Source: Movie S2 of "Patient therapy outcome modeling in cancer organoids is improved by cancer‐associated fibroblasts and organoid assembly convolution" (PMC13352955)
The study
The authors grow organoids from resected pancreatic, colon and gastric tumours, test drugs on them with and without cancer-associated fibroblasts, and compare the results with the donors' clinical data. They also develop a live-imaging test, the Organoid Convolution Assay, which measures how cells from dissociated organoids behave in culture.

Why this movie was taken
It is the gastric cancer example of that assay. Organoids were enzymatically dissociated, plated on a layer of basement membrane extract, left 30 min, then covered with organoid medium containing 10% of the extract. No drug or fluorescent marker is mentioned. Single panel; label-free bright-field imaging, processed from Z-stacks, with objects appearing bright on dark. The assay records the first 24 h of culture; the frame interval and exact span of this file are not given. The patient line is not stated (a related figure uses line GC9). The white scale bar is unlabelled; it is 20 µm in the related figure, so probably similar here. The authors count objects under 9.5 µm across as single cells and larger ones as small organoids.

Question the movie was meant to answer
How do the positions, sizes, number and spacing of the cells and larger objects change over time, if at all?

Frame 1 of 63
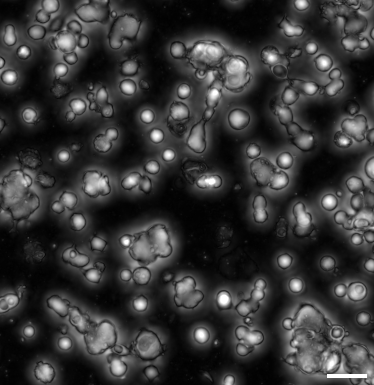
These are gastric cancer cells just released from their organoids, and the assay asks whether they can rebuild multicellular structures. In an intact organoid, carcinoma cells hold one another through E-cadherin junctions (if the tumour has kept them), grip laminin and collagen IV through integrins, and often enclose a lumen. Enzymatic dissociation breaks many of these contacts. On basement membrane extract, surviving cells can re-adhere, crawl, merge, divide or die, so the number, size and spacing of objects over the first day should reflect those behaviours combined.

At the start the population is only partly dissociated. Many cells are solitary and smoothly round, as expected when little adhesion or cortical tension from neighbours shapes them; if the bar is 20 µm, most are about 7–9 µm across, within the authors' single-cell class. Others remain in doublets, beaded chains and lobed clusters, some joined by thin, stretched necks, probably contacts that survived digestion, although some could have re-formed during settling. A few clusters keep smooth outer contours, suggesting that neighbouring cells are still tightly cohesive. Faint, wrinkled, granular bodies among them are probably dead cells or debris from dissociation. One frame cannot show which cells are motile or viable.

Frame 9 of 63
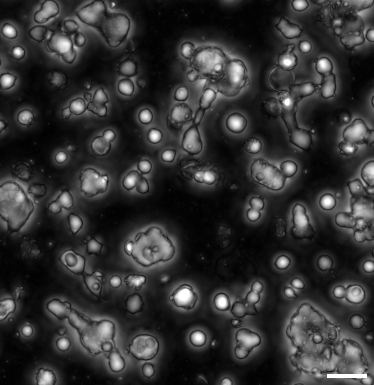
Cohesion is now beating dissociation: the fragments are compacting, mostly by reshaping themselves, while many lone cells stay round and near where they settled. The three-lobed cluster below the centre pulls into a nearly round body, the bulging pair right of centre becomes a smooth-sided capsule, and the beaded chain at upper right loses its constrictions to form a cord. This probably reflects spreading cell–cell junctions, with cortical actomyosin pulling in the free surface. Near that cord, a doublet swings against a round neighbour and stays attached.

At least one cell is also dividing. A lone cell just above the largest aggregate, about 8 µm wide if the bar is 20 µm and round until now, splits within one frame into two equal halves facing each other across a narrow gap. No DNA is labelled, but cytokinesis is by far the likeliest reading, so some other round cells may be rounded for mitosis rather than simply unattached.

Other cells are probably dying. At the cord's upper end, one becomes granular and shrinks to a bright body; beneath the central aggregate, a round cell collapses between neighbouring frames into a wrinkled, granular one; and a thin-walled blister beside another cell swells steadily, as when a membrane detaches and takes up fluid.

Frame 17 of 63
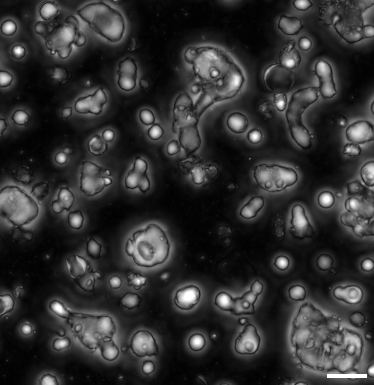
The fragments are now coarsening while individual cells divide. The round cell beside the capsule is quickly drawn in, from point contact to a shared contour, then changes slowly; cadherins in other systems broaden contacts in this way by lowering tension at the interface [PMC3722483]. The dumbbell-shaped pair at upper left rounds into an ovoid, and the big upper cluster pulls its two lobes under one outline as its stretched strand shortens.

The two daughters above the largest aggregate have not parted. They flatten against each other over several frames into one round body about 8 µm wide if the bar is 20 µm, as wide as their mother. The upper cell of the small doublet below the capsule splits in the same abrupt way and re-flattens, making that body at least three cells, and a lone cell at lower left elongates, forms a cleft and rounds again, probably also a division. Daughters held together like this could still count as one "single cell", so neither divisions nor mergers can be read from the object count alone.

The cord sorts live from probably dying cells: the bright, granular body leaves the junction, and the two arms close into one smooth curve. The nearby blister still swells. One blebby lone cell moves beside a large round neighbour and smooths, which argues against it dying, but they have not merged.

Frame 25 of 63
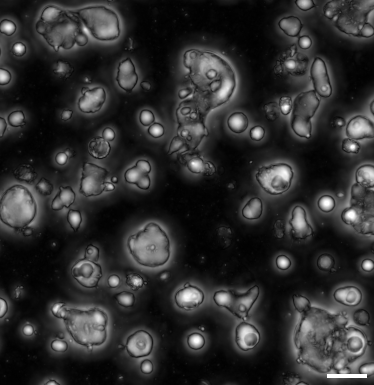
The blister has burst, and that favours lytic death: its wall swells to a thin shell, then vanishes between two neighbouring frames, leaving the cell beside it ragged and granular. Detached membrane giving way under fluid pressure would do this.

Elsewhere, aggregates now recruit neighbours while division continues. At lower right, the body formed by the two daughters turns teardrop-shaped as it attaches to the largest aggregate, suggesting active adhesion or crawling by a unit that is two cells. At lower left, a star-shaped lone cell and a small cluster with a compartment come together, and another cluster draws its bulging round cell into one outline, while the cord shortens and thickens. Below the two large upper-left bodies, one cell of a small pair splits within one frame into two halves that flatten back on the pair, so this body probably grows by division. The two large bodies press together but keep their boundary, and several round pairs still stay separate, so proximity alone does not ensure merging.

Round internal compartments are also changing: one enlarges as the capsule rounds up, while the central aggregate's cavity shrinks to a small spot. These could be small lumens, vacuoles or enclosed cells; bright-field cannot distinguish them.

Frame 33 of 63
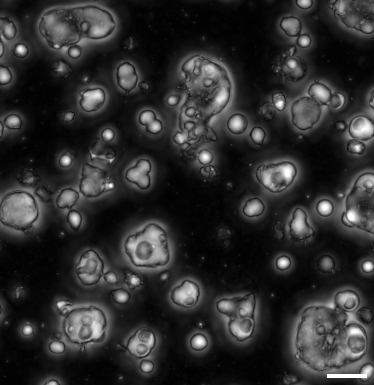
Many clusters are now probably inflating inside while they continue to join. The central aggregate's spot grows back into a large round compartment, and compartments appear or enlarge in several other clusters. This reversible change in size favours fluid-filled lumens or vacuoles, perhaps driven by ion and water transport, over enclosed cells, although movement through the focal planes could contribute.

Merging has advanced where contact already existed: the two large upper-left bodies now share one outline, and the triangular cluster near the bottom draws in the round body beneath it, shortening their thin bridge into a broad junction. A round pair left of the big upper cluster also comes into contact.

Aggregates also leave cells outside. The upper-left pair pinches off a round cell, and a bright cell that had lain against the big cluster's tail rounds up beyond it. The cord and the doublet hinged to its upper end remain two joined bodies, each rounding up separately; the upper one swings and its compartment bulges out at its tip, perhaps as a large bleb or an extruded cell.

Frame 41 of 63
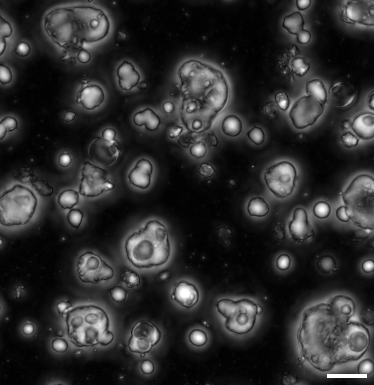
Aggregates keep tightening while individual units at their margins swell and probably die. The compartment at the upper cord body's tip balloons steadily into a thin shell, widening roughly 1.7-fold, while the body beside it stays bright and intact. A ragged body left of centre also swells into a taut, nearly empty sphere. Both resemble the earlier blister before it burst, so water entry through failing membrane control is likely, though neither has ruptured yet.

Division also continues. In the round pair left of the big upper cluster, one cell splits within one frame into two halves that press back together almost at once, so the heart-shaped unit that results contains at least three cells and owes its growth to division as well as adhesion. A lower-left cluster, by contrast, grows by taking in its round neighbour. Meanwhile the big upper cluster draws its ragged tail under a smooth contour and leaves granular remnants outside, so compaction also excludes debris.

Internal compartments do not all inflate: the central aggregate's grows slightly, while the capsule's shrinks. The lower cord body briefly elongates and then rounds, probably through active cortical contraction.

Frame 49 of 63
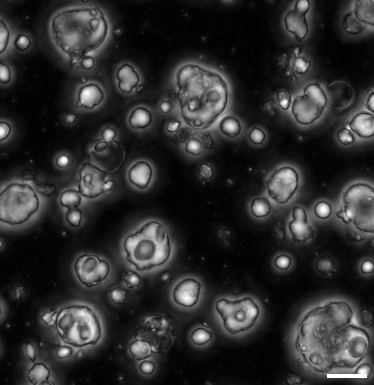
Cells are now dying inside otherwise living clusters while the survivors keep joining. In the two-compartment cluster near the bottom, the upper compartment balloons into a thin shell and then quickly fills with granular, wrinkled material, while its partner stays bright and rounds up. It was probably a swelling cell, so my lumen or vacuole reading cannot hold for every compartment. The two earlier shells dim while still widening, the left one by roughly a fifth and the cord's by roughly a tenth, as expected if water keeps entering and dilutes what remains inside. If the bar is 20 µm they are now about 13–17 µm across, so dying cells could count as small organoids.

Elsewhere, the heart-shaped body rounds up, the lower-left cluster absorbs its side cell, and the two cord bodies broaden their contact under nearly one outline, though a boundary remains. This still fits adhesion spreading under cortical tension.

At lower left, a round single cell, probably the same one throughout, abruptly becomes spindle-shaped and shifts toward an irregular body entering the field, suggesting matrix-based crawling.

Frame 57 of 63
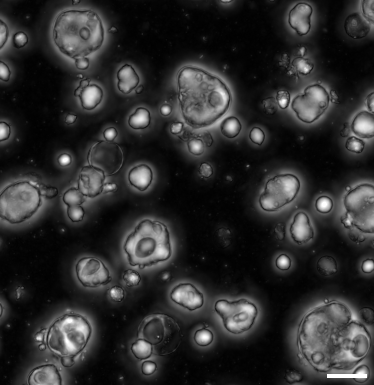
The units are still joining late in the movie, and the capsule now gains a compact body that had stayed separate below it. That body looks like one round cell, about 9 µm wide if the bar is 20 µm, but it was the small doublet whose upper cell divided, so it holds at least three cells. The two meet almost at once, then broaden their contact over a few frames until the newcomer is a lobe under one outline. This again suggests fast adhesion followed by slower cortical remodelling, though which partner moved is unclear. The doublet at upper right and the two cord bodies also lose most of their constrictions, and the teardrop-like body right of centre retracts its neck. The spindle-shaped cell disappears at the irregular body's edge, probably by joining it.

The shell beside the cord collapses abruptly to a wrinkled scrap, supporting lytic death, while the cord survives. A swollen sphere at the edge of the upper-right aggregate also loses its bright rim within one frame and turns dim and granular. The left shell stays taut.

The central aggregate extends and withdraws a small bleb, then its margin becomes scalloped while its compartment persists. Its cortex is therefore probably still contractile.

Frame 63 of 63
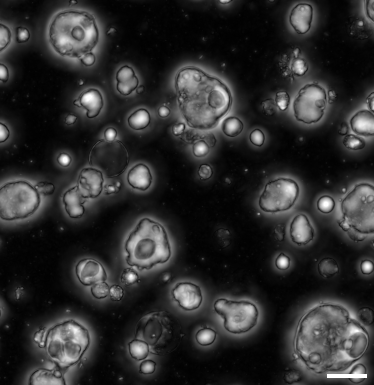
Clusters are still sorting their cells as the movie ends: one now expels a cell while others tighten. In the single-compartment cluster left of the central aggregate, the lower end tapers, bulges and pinches into a round granular cell over a few frames, and the remainder closes into a smooth sphere around its compartment. The cell's texture suggests it is dying, and epithelia elsewhere extrude such cells by actomyosin contraction and crawling of their neighbours [PMC7810754]. At about 7–9 µm if the bar is 20 µm, it could count as a new single cell, so the object count can also rise without division.

Elsewhere, the notched upper-right cluster and the body right of centre round up, and the beaded pair at left broadens its contact. The small upper-left body in which a cell divided earlier deepens its clefts; it shows three lobes, so its cells are rounding or loosening rather than necessarily dividing again. The compact body beside it puts out a curled lobe in the last two frames, which could be protrusion or the start of separation.

The left shell widens slightly, still taut, while a dim granular sphere at upper right collapses to scraps, so death continues alongside reassembly. Many lone cells remain single, so assembly is incomplete.

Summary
Cells from dissociated gastric cancer organoids rebuild multicellular bodies mainly by remodelling contacts they already have, while some divide and others die. Frame 1 shows lone cells, chains and lobed clusters. By frames 9–17 many fragments have compacted, and touching cells have broadened small contacts into shared contours. This fits junction spreading followed by slower actomyosin-driven rounding, although neither was labelled. Through frames 25–33 the large upper-left bodies join and the big upper cluster shortens. Compartments appear or enlarge in several clusters, and some may be lumens. Merging continues to the end: the two cord bodies share one outline by frame 63.

Division occurs throughout the first half. Cells split within about one frame into two equal halves at frames 9, 10, 19 and 36, and probably at 16. The daughters then flatten back together instead of parting.

Death accompanies assembly. Blisters swell and burst or collapse (by frame 25, and again around frames 51–57), and one cell balloons within a cluster by frame 49. Living clusters leave debris outside, and one expels a granular cell near frame 63. If the file spans 24 h, each interval is about 23 min, but neither value is given, and the assay's other example movies have 84 and 95 frames, so the files cannot all share one span and one interval.

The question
The movie answers this partly. All four properties change. By eye, separate objects become fewer, from the first frames through to the end, and multicellular bodies become larger through merging and division, although compaction can shrink a cluster's footprint. Many lone cells move little: several that were followed end within about 4 µm of where they began if the bar is 20 µm, while chains and large clusters retract or shift. Gaps widen where fragments condense, yet close neighbours persist, so spacing changes unevenly. Contact and merging account for more of the change than long-range migration.

The movie cannot give reliable rates: timing is unstated, tightly touching cells cannot be counted dependably, and cells enter or leave the field. Division, death, expulsion and swollen shells all alter counts and sizes.

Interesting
1. Some cells swell into taut, nearly empty shells before collapsing (frames 17–63). Lytic death is likely (fairly confident), but its pathway is unknown. Dye-exclusion and annexin V imaging, with inhibitors of necroptosis, pyroptosis or ferroptosis, would test this. It matters because shells could be counted as small organoids.

2. Compartments behave differently: the central aggregate's shrinks, regrows and persists (frames 17–63), whereas another compartment was probably a dying cell (frame 49). Lumens, vacuoles and engulfed cells may all be present (low confidence for any single case). Confocal imaging of membranes, ZO-1, apical markers and LAMP1, plus blocking ion transport, would separate them.

3. Contact does not ensure merging: a round cell beside the cluster near the bottom stays separate from frame 17 to 63, while the capsule quickly takes in a compact neighbour in frames 51–57. The separation is clear, its cause is not; differences in cadherin, contractility, viability or depth are possible. Live E-cadherin and viability imaging in 3D, with cadherin blocking or myosin inhibition, could distinguish these.

4. Divisions are hidden from a size-based count. The daughters of frame 9 become one round body as wide as their mother by frame 16, and a body of at least three cells is only about 9 µm wide before it joins the capsule (division very likely, though DNA was not labelled). A small object under 9.5 µm may therefore be a dividing or already clonal unit. A live histone marker would show how much early growth is division and how much is assembly.

